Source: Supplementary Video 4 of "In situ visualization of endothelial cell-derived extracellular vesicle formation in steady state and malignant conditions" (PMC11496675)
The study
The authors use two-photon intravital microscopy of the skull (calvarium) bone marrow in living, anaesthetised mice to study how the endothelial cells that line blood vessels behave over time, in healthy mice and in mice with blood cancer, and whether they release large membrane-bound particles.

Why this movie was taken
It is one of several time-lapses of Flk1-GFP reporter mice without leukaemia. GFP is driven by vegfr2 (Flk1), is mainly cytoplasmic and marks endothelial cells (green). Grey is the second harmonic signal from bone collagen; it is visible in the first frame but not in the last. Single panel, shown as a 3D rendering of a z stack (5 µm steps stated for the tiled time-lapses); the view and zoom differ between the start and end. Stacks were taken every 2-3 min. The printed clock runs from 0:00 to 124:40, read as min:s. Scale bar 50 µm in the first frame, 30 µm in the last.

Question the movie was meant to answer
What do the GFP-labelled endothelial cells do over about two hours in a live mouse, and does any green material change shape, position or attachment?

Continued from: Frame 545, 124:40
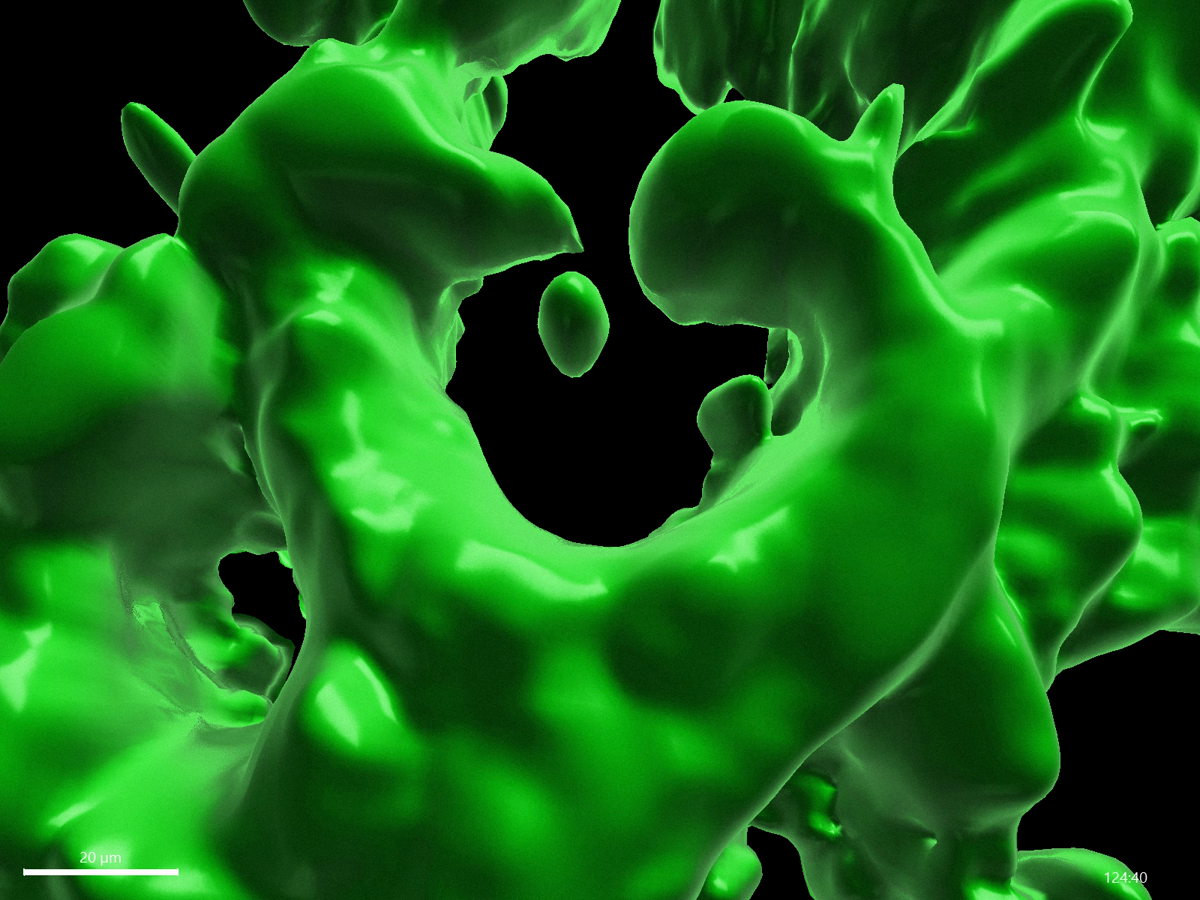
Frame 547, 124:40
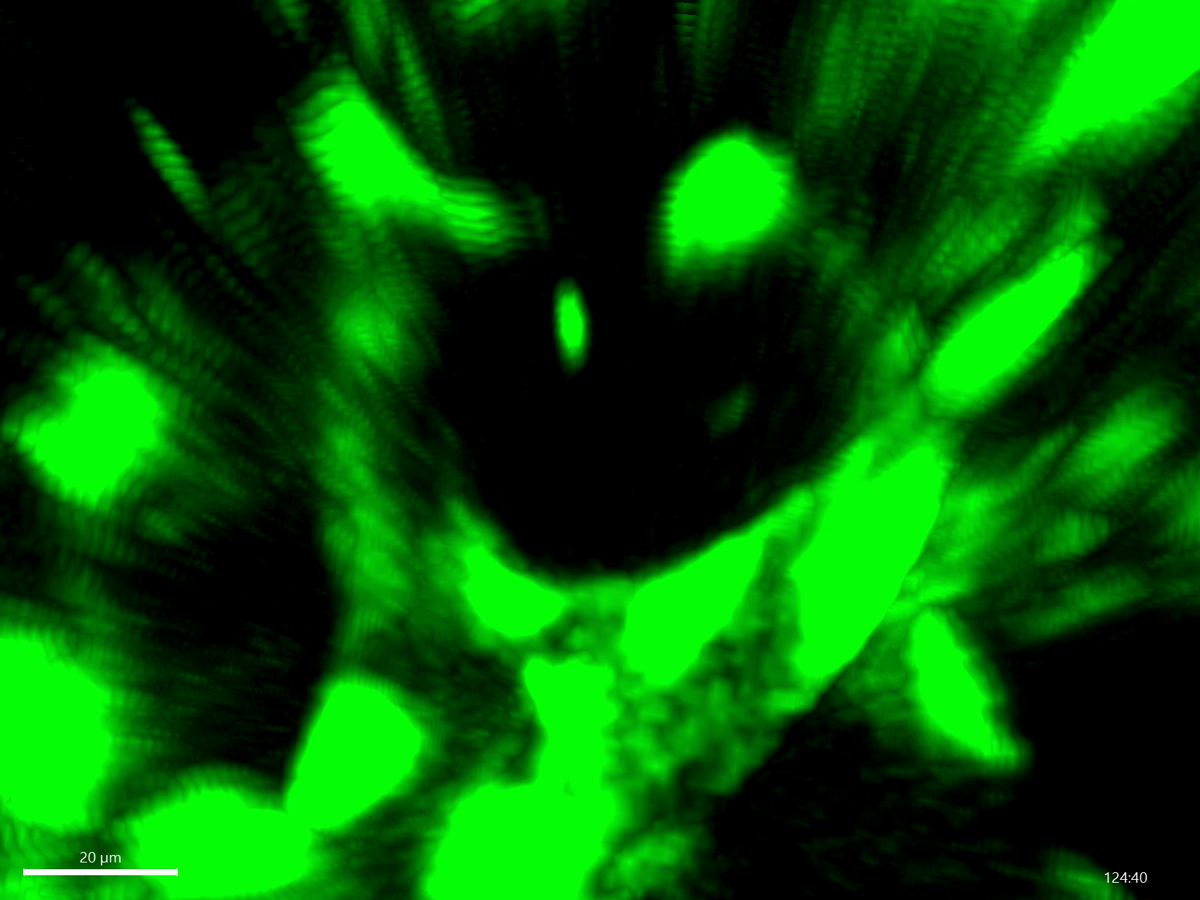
The endothelium has had no time to change, with the clock still at 124:40, but showing GFP as measured brightness instead of a drawn surface reveals how its walls are built. Intense bodies, roughly 15-35 µm long, sit within much dimmer, mottled sheets around the opening. This fits thick, GFP-rich endothelial cell bodies joined by thin sinusoidal wall, although no nuclear or junction marker separates the cells. The smooth surface exaggerated the thickness of the trunks.

The droplet is as distinct as before but slimmer, roughly 4 by 11 µm, and no GFP strand joins it to either stump, which supports separation. The small oval is a dimmer streak, also without a visible strand, so it is nearer the detection limit. The intense parts of the stumps lie about 15 µm or more apart. The blunt knob is a compact bright body and may be a cell body rather than recoiled cytoplasm. The small body near it is very faint and shows no clear stalk, so my reading of an attached bud weakens.

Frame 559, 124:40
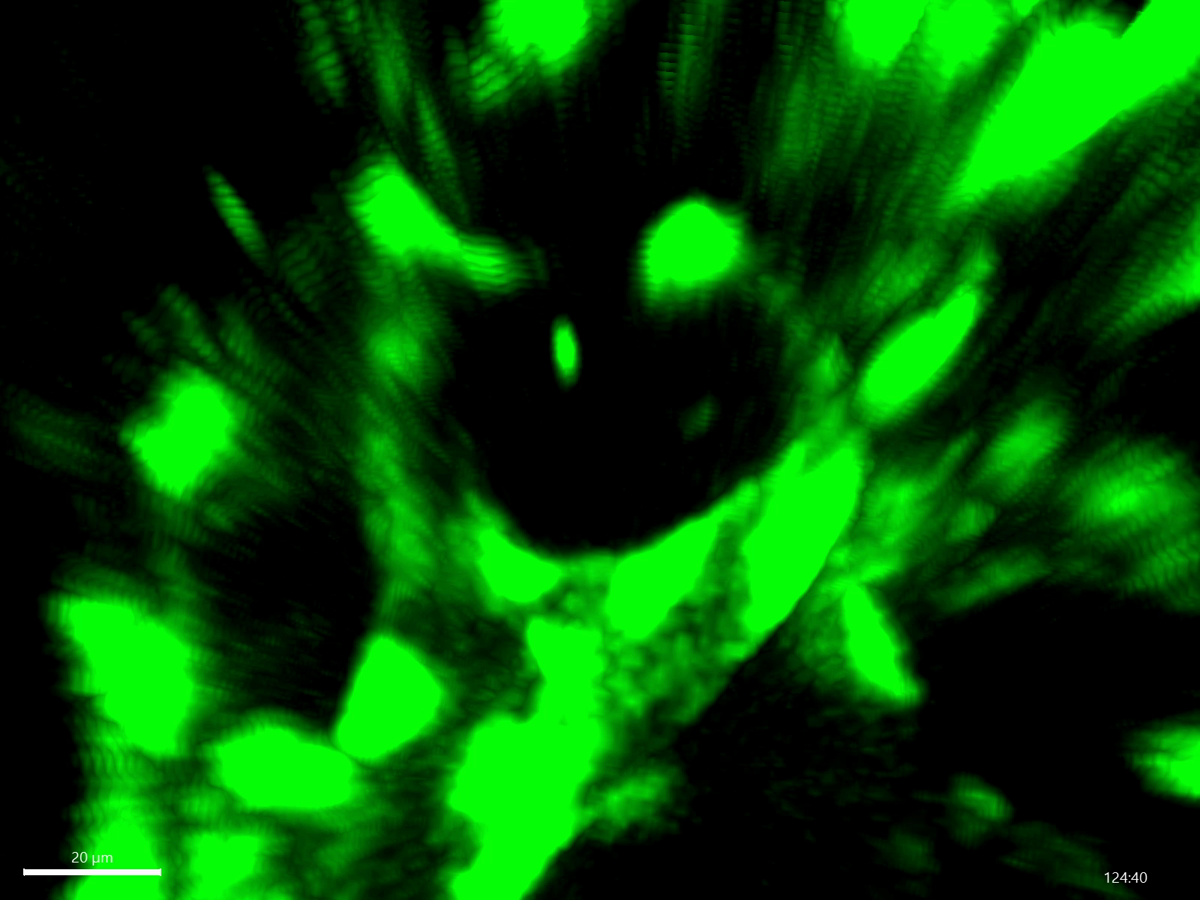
The endothelium does nothing new here: the clock stays at 124:40, and the view only draws back and tilts slightly. The wider field shows that the cell-body pattern around the droplet's opening repeats nearby. A second, neighbouring opening is also ringed by intense bodies, roughly 15-25 µm across, joined by dim GFP, as expected if sinusoidal walls are thin cytoplasm strung between thicker cell bodies. Uneven Flk1 promoter activity between cells could add to the contrast, and the display is saturated, so nuclei and cell borders inside the bright bodies are lost.

The droplet still has no visible strand to either stump. Its core is nearly as bright as the stumps and far brighter than the thin walls, which fits a compact portion of GFP-rich cytoplasm rather than a torn flap of sheet, though this does not prove where it came from. The small body nearby remains faint and without a clear stalk, so its attachment is unresolved.

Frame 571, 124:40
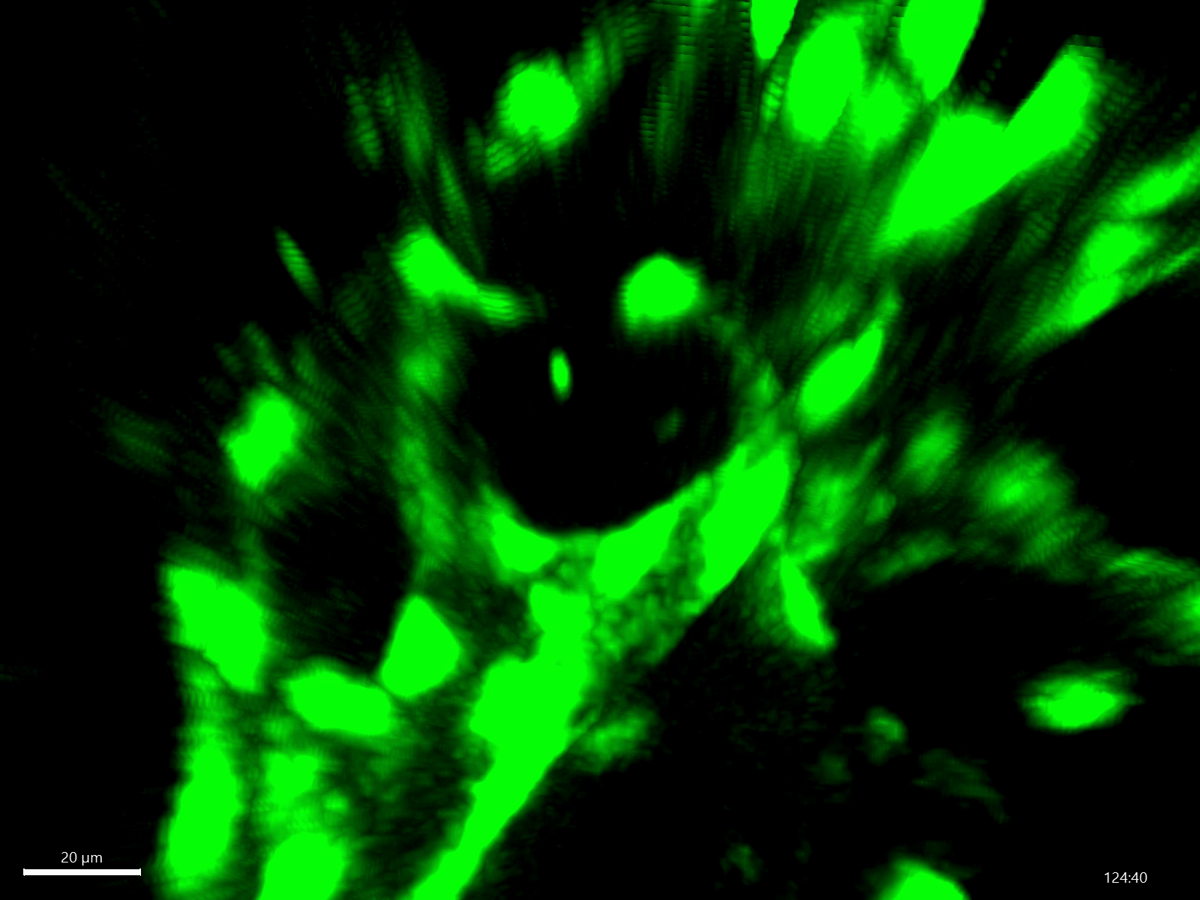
The endothelium does nothing new here: the clock stays at 124:40, and only the view draws back and tilts. The wider field brings back the chain's rounded lobe as an intense body about 10 by 17 µm, apart from the network with no visible GFP link. Its size and brightness match the cell bodies in the walls, so the lobe is probably a whole endothelial cell body on a wall too thin or dim to show, not a shed particle, and apparent isolation alone is weak evidence of shedding. The droplet's case rests instead on its forming at the bridge's parted neck, touching the bridge on and off, and then staying clear.

The droplet still has no strand to either stump and now measures roughly 3 by 8 µm, its length probably stretched by axial blur.

I have treated its opening as marrow tissue, but an unlabelled space about 45 µm wide ringed by cell bodies and thin wall could also be the lumen of a wide sinusoid. The droplet's long stay favours tissue, a tether or stalled flow; only a plasma or flow marker could decide.

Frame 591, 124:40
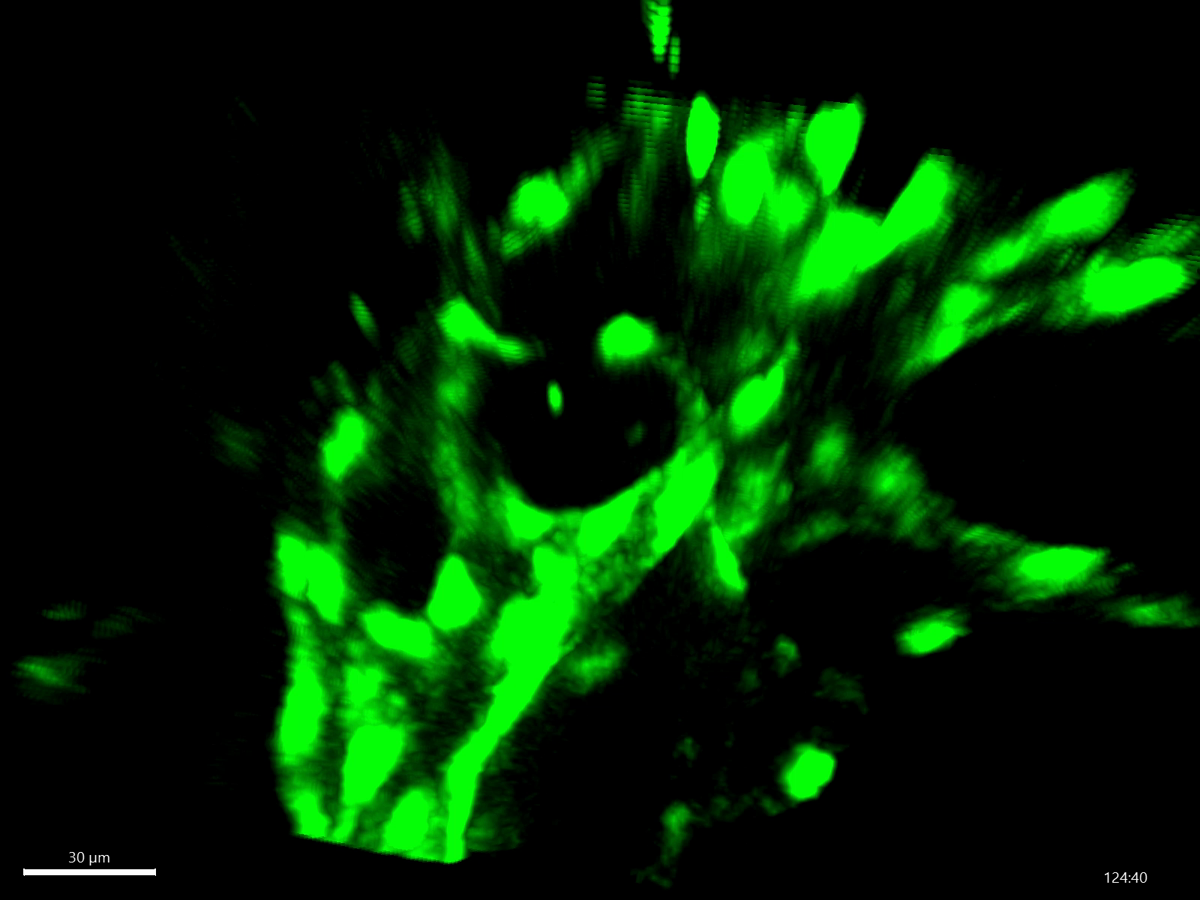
The endothelium does nothing new here: the clock stays at 124:40, and the view only draws back. The wider field supports the picture of cell bodies strung along thin wall, because intense bodies now sit along a dim, nearly continuous GFP band that borders a large signal-poor space. The compact body now in view, about 12 µm across, is by its position the rounded end of the hook, and the faint, broken GFP trailing from it is the rest of the hook and the knobbly process. The hook is thus probably a cell body with very thin, dim cytoplasm, which explains why its parts kept joining and separating, and strengthens the caution that apparent isolation is not shedding.

The trunk is cut flat where the imaged volume ends, so its vessel probably continues beyond. There it is roughly 40 µm wide, with intense strands along both borders and dimmer GFP between, as expected of a hollow sinusoid, though no flow marker shows a lumen.

The droplet still has no visible strand to either stump and remains a probable, unproven, released piece.

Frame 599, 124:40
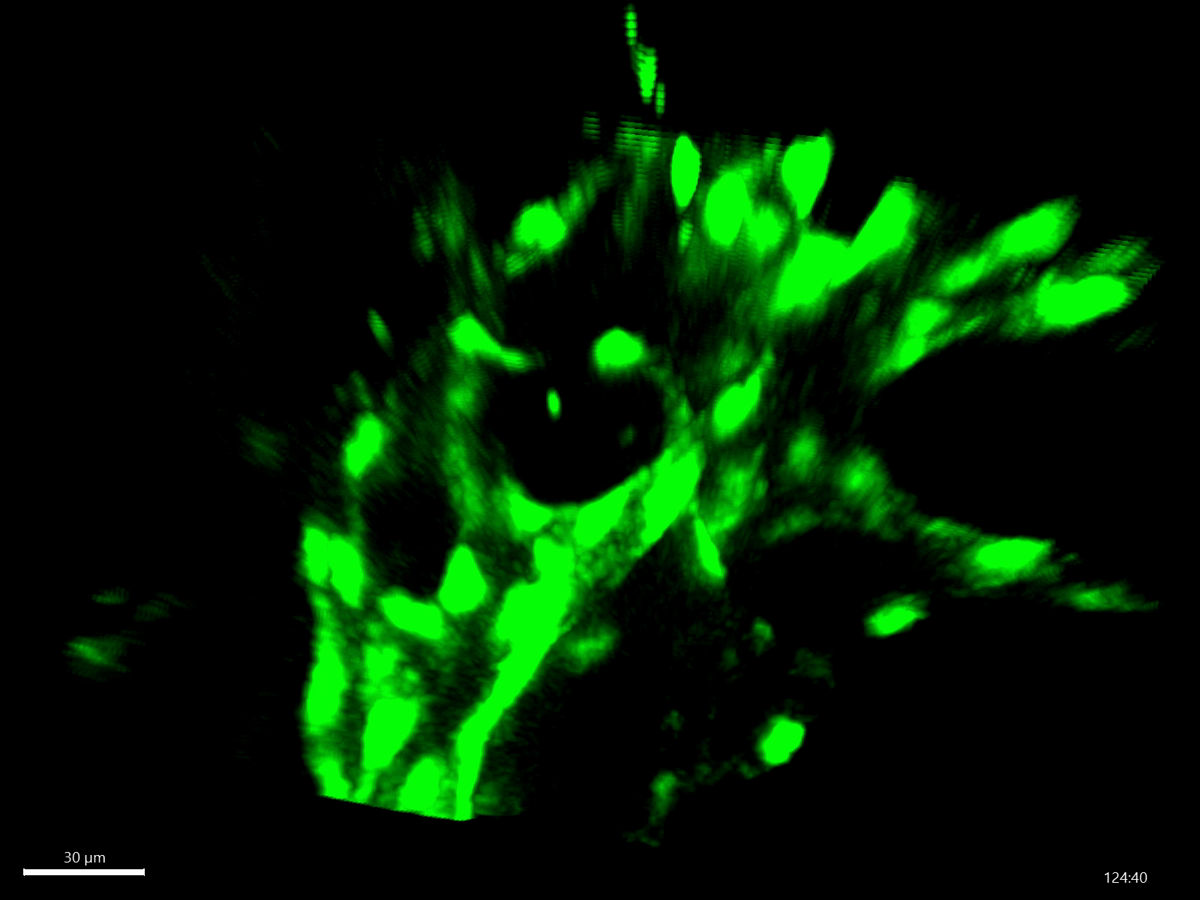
The endothelium does nothing new here: the clock stays at 124:40 and the view only draws back slightly. Every cell body and strand keeps its place relative to its neighbours.

The wider field now takes in the outer ends of two endothelial arms flanking the large signal-poor space, which open to roughly 65 µm apart. One arm carries elongated bodies about 20-25 µm long. The other continues past its last intense body as a dim, tapering tail. These ends need not be sprout tips or retracting cells: the stepped texture on the first arm suggests that the imaged volume stops there, and the tail may simply fade below detection. The space between could be marrow tissue or a wide sinusoid lumen, which GFP alone cannot decide.

The droplet, still about 3 by 8 µm with no visible strand to either stump, remains a probable but unproven released piece of endothelial cytoplasm.

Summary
Sinusoidal endothelium lines marrow vessels beneath the skull bone, where thin walls let blood cells enter and leave the circulation. GFP shows this endothelium as a branched network under bone collagen at 0:00. Brightness views at 124:40 suggest thick cell bodies joined by dim, thin wall. The main trunks and loops persist from the first stack, still displayed at 2:27, to 124:40, while thin processes remodel. A small oval beside the wall, joined to it at about 3 minutes, stands apart by about 26 minutes but comes close to the detection cutoff. A shelf on the upper trunk contracts into a lobe by about 60 minutes and then a bud, which looks detached at 91-93 minutes but rejoins. A slender bridge opens and rejoins several times, by about 2-4 µm. At 99:18 a droplet hangs at its parted neck; it touches the rejoined bridge on and off until 115:43. From 116:16 the bridge is open and the droplet clear to the end. The tip of a nearby finger-like process necks, stands apart as a ball at 102:02, enlarges and vanishes at 116:16. Changes while the clock stands at 0:00 or 124:40 come from viewpoint and display, and the blank at 93:50-96:01 is missing data.

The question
The movie answers partly. Endothelial cells keep their vessel framework while some processes bud, neck and separate. Material clearly changes shape, and attachment changes repeatedly, so single stacks are poor evidence of release. The droplet, absent before 99:18, is the best candidate: it forms where the bridge parts, after a swelling at that neck, and finally stays clear in surface views from several angles and in the brightness view. The finger-tip ball is a second candidate, but it is lost from view; the small oval is a third. The chain's lobe and the hook's round end match cell bodies in size and brightness, so they are probably cells on thin wall. GFP-poor tethers, passing cell fragments and light damage remain possible. One untreated field cannot show how common this is, and GFP alone cannot establish membrane integrity, contents or entry into blood.

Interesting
1. The droplet stays near the bridge for about 25 minutes, touching it on and off for the first 16. I am fairly sure it lingers, but not whether it lies in tissue, on a tether or in stalled flow. A plasma dye with a membrane marker would place it, and macrophage labelling could show whether it, or the ball that vanished, is engulfed.

2. The bridge's final opening could be early pruning of a capillary or loss of a process spanning a lumen. It is the longest of several gaps, but lasts only about 8 minutes and varies in width, while earlier gaps closed, so permanence is unproven. Flow, junction and basement-membrane markers would separate these, and lower laser exposure would test for light damage.

3. Rounding has different outcomes: the chain's lobe lengthened and rounded again, the trunk's bud rejoined, and the droplet and finger-tip ball probably separated. Local tension and adhesion may decide whether a bud is reabsorbed or released. Confidence is low, because surface cutoff and viewpoint alter shape. Membrane and actin reporters, with acute myosin inhibition, could test this, and a nuclear marker would distinguish fragments from whole cells.

